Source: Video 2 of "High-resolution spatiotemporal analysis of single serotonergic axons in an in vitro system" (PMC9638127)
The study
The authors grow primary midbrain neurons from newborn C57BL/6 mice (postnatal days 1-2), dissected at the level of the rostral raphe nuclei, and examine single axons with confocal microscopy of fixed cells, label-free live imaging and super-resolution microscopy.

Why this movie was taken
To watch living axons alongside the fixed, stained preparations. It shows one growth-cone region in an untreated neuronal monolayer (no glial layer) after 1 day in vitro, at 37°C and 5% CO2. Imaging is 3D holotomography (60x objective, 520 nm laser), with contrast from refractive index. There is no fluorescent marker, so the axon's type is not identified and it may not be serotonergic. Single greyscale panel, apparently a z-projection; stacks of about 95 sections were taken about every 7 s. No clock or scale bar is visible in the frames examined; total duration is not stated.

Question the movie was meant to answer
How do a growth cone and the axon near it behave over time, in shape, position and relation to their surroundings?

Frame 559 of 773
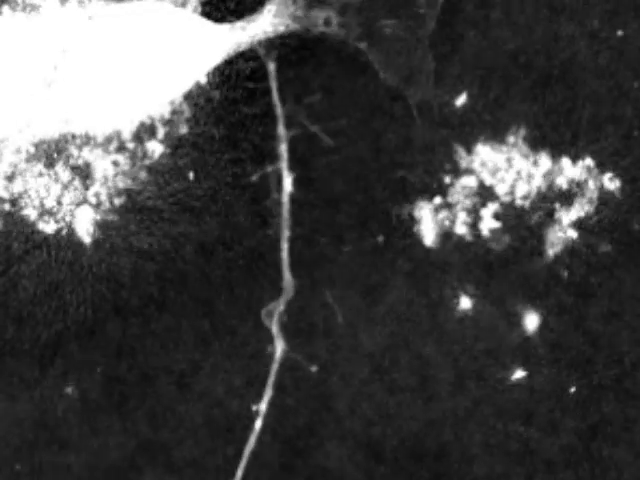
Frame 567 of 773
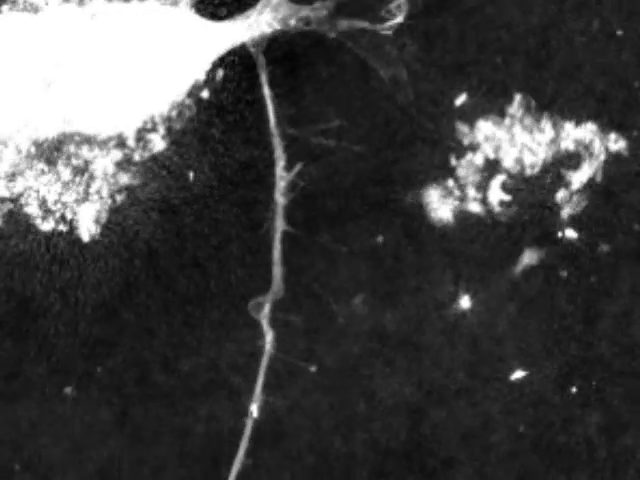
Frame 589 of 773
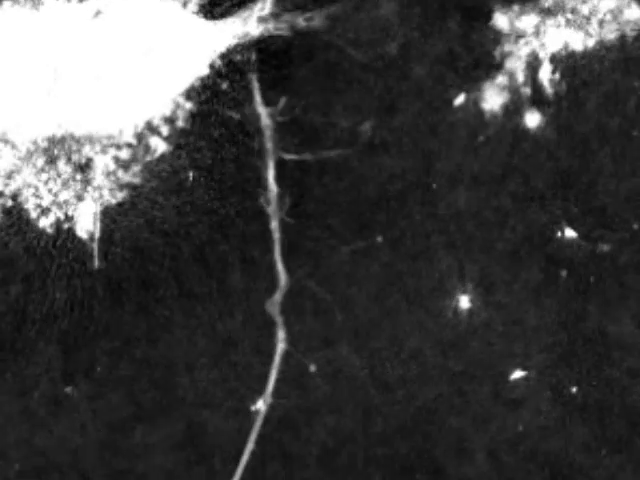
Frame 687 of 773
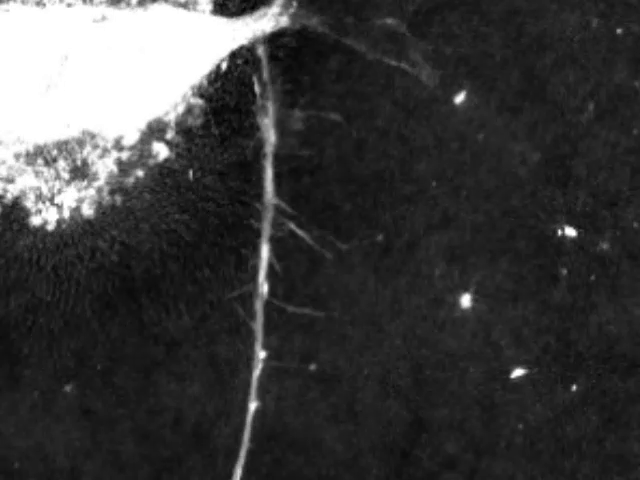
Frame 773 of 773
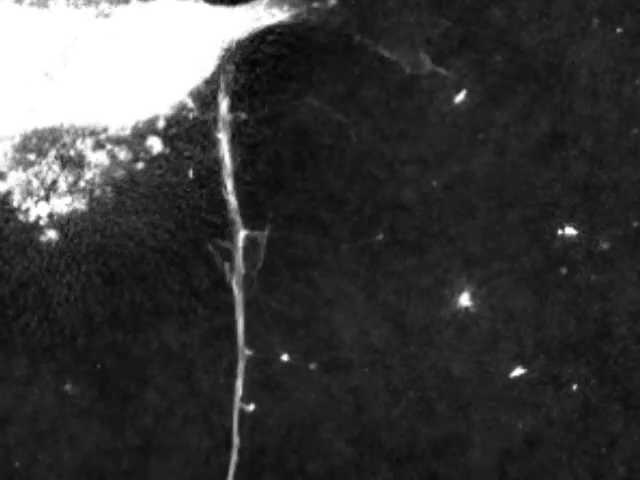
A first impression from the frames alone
A dense bead leaves the axon and moves along a side tether toward its anchor. Seen: the bead sits just off the shaft at 706, on the shaft at 728, about a third of the way out at 750 and more than halfway to the fixed speck at 773. The speck stays put and the thread is visible for much of this time. The reversals argue against simple elastic recoil. Inference: cytoplasm, a vesicle or a membrane swelling may travel on a retraction-fibre-like tether of an axon. Established: migrating non-neuronal cells can form vesicular swellings (migrasomes) on retraction fibres. A migrasome-like structure, a membrane pearl or actin-driven cargo are all possible. The background does not predict this.

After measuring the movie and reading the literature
A bead wanders off an axon's side thread
In one movie, one dense bead about half a micrometre across moves from beside a young axon onto a thin side thread and ends more than halfway to the thread's fixed foot, much as extracellular vesicles are already known to ride on neuron surfaces.

What could not be tested comes first. The movie is an unlabelled projection, so whether the bead is inside or outside the membrane, its height, and what moves it are unknown. The event is one bead on one thread in one movie.

The observation itself is real. A compact bright bead beside the axon moves onto the lowest side thread and, in the last frame, lies 62% of the way from shaft to foot. The foot is steady to about 0.5 pixel while the bead moves 2 to 14 pixels per stack, so noise and drift do not explain it. The 773 frames are only 181 stacks, and travel on the thread covers eight. In all eight the bead lies within 0.3 um of the line from thread base to foot. Six of seven steps are outward and one is clearly back. At the shaft its steps partly followed the shaft (r 0.60); on the thread they did not (r -0.07, seven steps), which makes simple towing unlikely but is a small test.

Two measurements weaken the case. The thread between bead and foot clearly exceeds control lines in four of eight stacks. Free debris in the same movie takes steps as small as this in 42% of links, so small steps do not prove attachment.

The bead is seen beside the shaft before it is on the thread, and it does not grow there. That disfavours a migrasome or membrane pearl. It leaves a cluster at a lower foot at about frame 665 and is some 4 um further up by 689. A bead wanders both ways along the shaft from about 415, but its identity through the merge with the foot, and across a 20-pixel jump at 685-689, is inferred.

I favour, at about 50%, a large extracellular vesicle or debris particle on the outside of the membrane. It protrudes on both sides of the shaft, and one similar bead in Video 3 passes from one side of a shaft to the other, though it rides no thread. An internal organelle entering the tether is the main rival.

The source paper describes feet and tethers. Its Fig. 7, 760 s, shows this bead at the thread's base without comment, and no passage found reports the motion. PMC8275823 already shows large vesicles moving back and forth on neurites at 0.011 to 0.412 um/s and exploring filopodia; this bead's 0.02 to 0.16 um/s falls in that broad range. What is left as new is one native example on a stretched adhesion tether. Interest is low.

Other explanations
1) Internal organelle (lipid droplet, lysosome, mitochondrion) entering the tether, about 28%. For: high refractive index; two-way movement along the shaft resembles axonal transport; bulges around cargo are known in membrane nanotubes. Against: sits outside the outline and switches sides.
2) Retracted foot or filopodium tip blob sliding on the membrane, about 10%. For: similar size to the fixed feet (6-6.5 px against about 7 px), and it mixed with a foot at 575-655. Against: brighter than this thread's own foot (about 250 against 110; the other foot is as bright, about 240, so brightness does not exclude it); mobile.
3) Loose particle at another height, about 8%. For: no z data; 42% of free-debris links are 14 px or less. Against: 8 of 8 stacks within 0.3 um of the line, and a long history beside the same axon.
4) Membrane pearl or migrasome-like swelling formed on the thread, about 4%. For: bead on a retraction-fibre-like thread. Against: a bead is seen at the shaft first; no growth; migrasomes are described as local swellings of the fibre (abstracts).
5) Elastic recoil or towing by the shaft, as the cause of movement: steps were correlated (+0.60) at the shaft but not on the thread (-0.07, 7 steps). A partial contribution is not excluded.

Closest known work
Nearest: PMC8275823 (passages opened). Large astrocyte vesicles move on the outside of neurites, back and forth, 0.011-0.412 um/s, return to protrusions, and one explores filopodia of a growing axon. Same: reversals, speed range, off-axis wobble, visits to side protrusions. Differs: vesicles there were added and often placed by optical tweezers, with recapture as proof of outside position. Left as new: one unlabelled bead native to the dish, on a stretched adhesion tether with a fixed foot.
PMC6334941 (passages opened): theory of particles inside membrane tethers; relevant to the internal-cargo rival; no axon imaged.
PMC9950420, PMC12365025 (abstracts only): migrasomes form by local swelling on retraction fibres.
PMC11710774, PMC10243901 (abstracts only): microglial large vesicles moving on axon or neuron surfaces.
PMC9638127 (source, passages opened): feet and tethers, no moving bead.

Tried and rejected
Swelling first formed on the thread: disfavoured, a bead is seen at the shaft first. Encoding artefact: frames repeat, but each distinct stack shows the bead. Drift: foot fixed to about 0.5 px. A second mobile bead below: it is a fixed foot. Beads on the two upper threads: only a transient swelling at 707 and a kink, no track. Step size as proof of attachment: dropped, free debris too often steps as little. Trace through the foot merge: ambiguous, identity before 659 inferred. Video 3 bead on a thread: not clearly on it. One speck-drift readout locked onto wrong pixels and was not used.

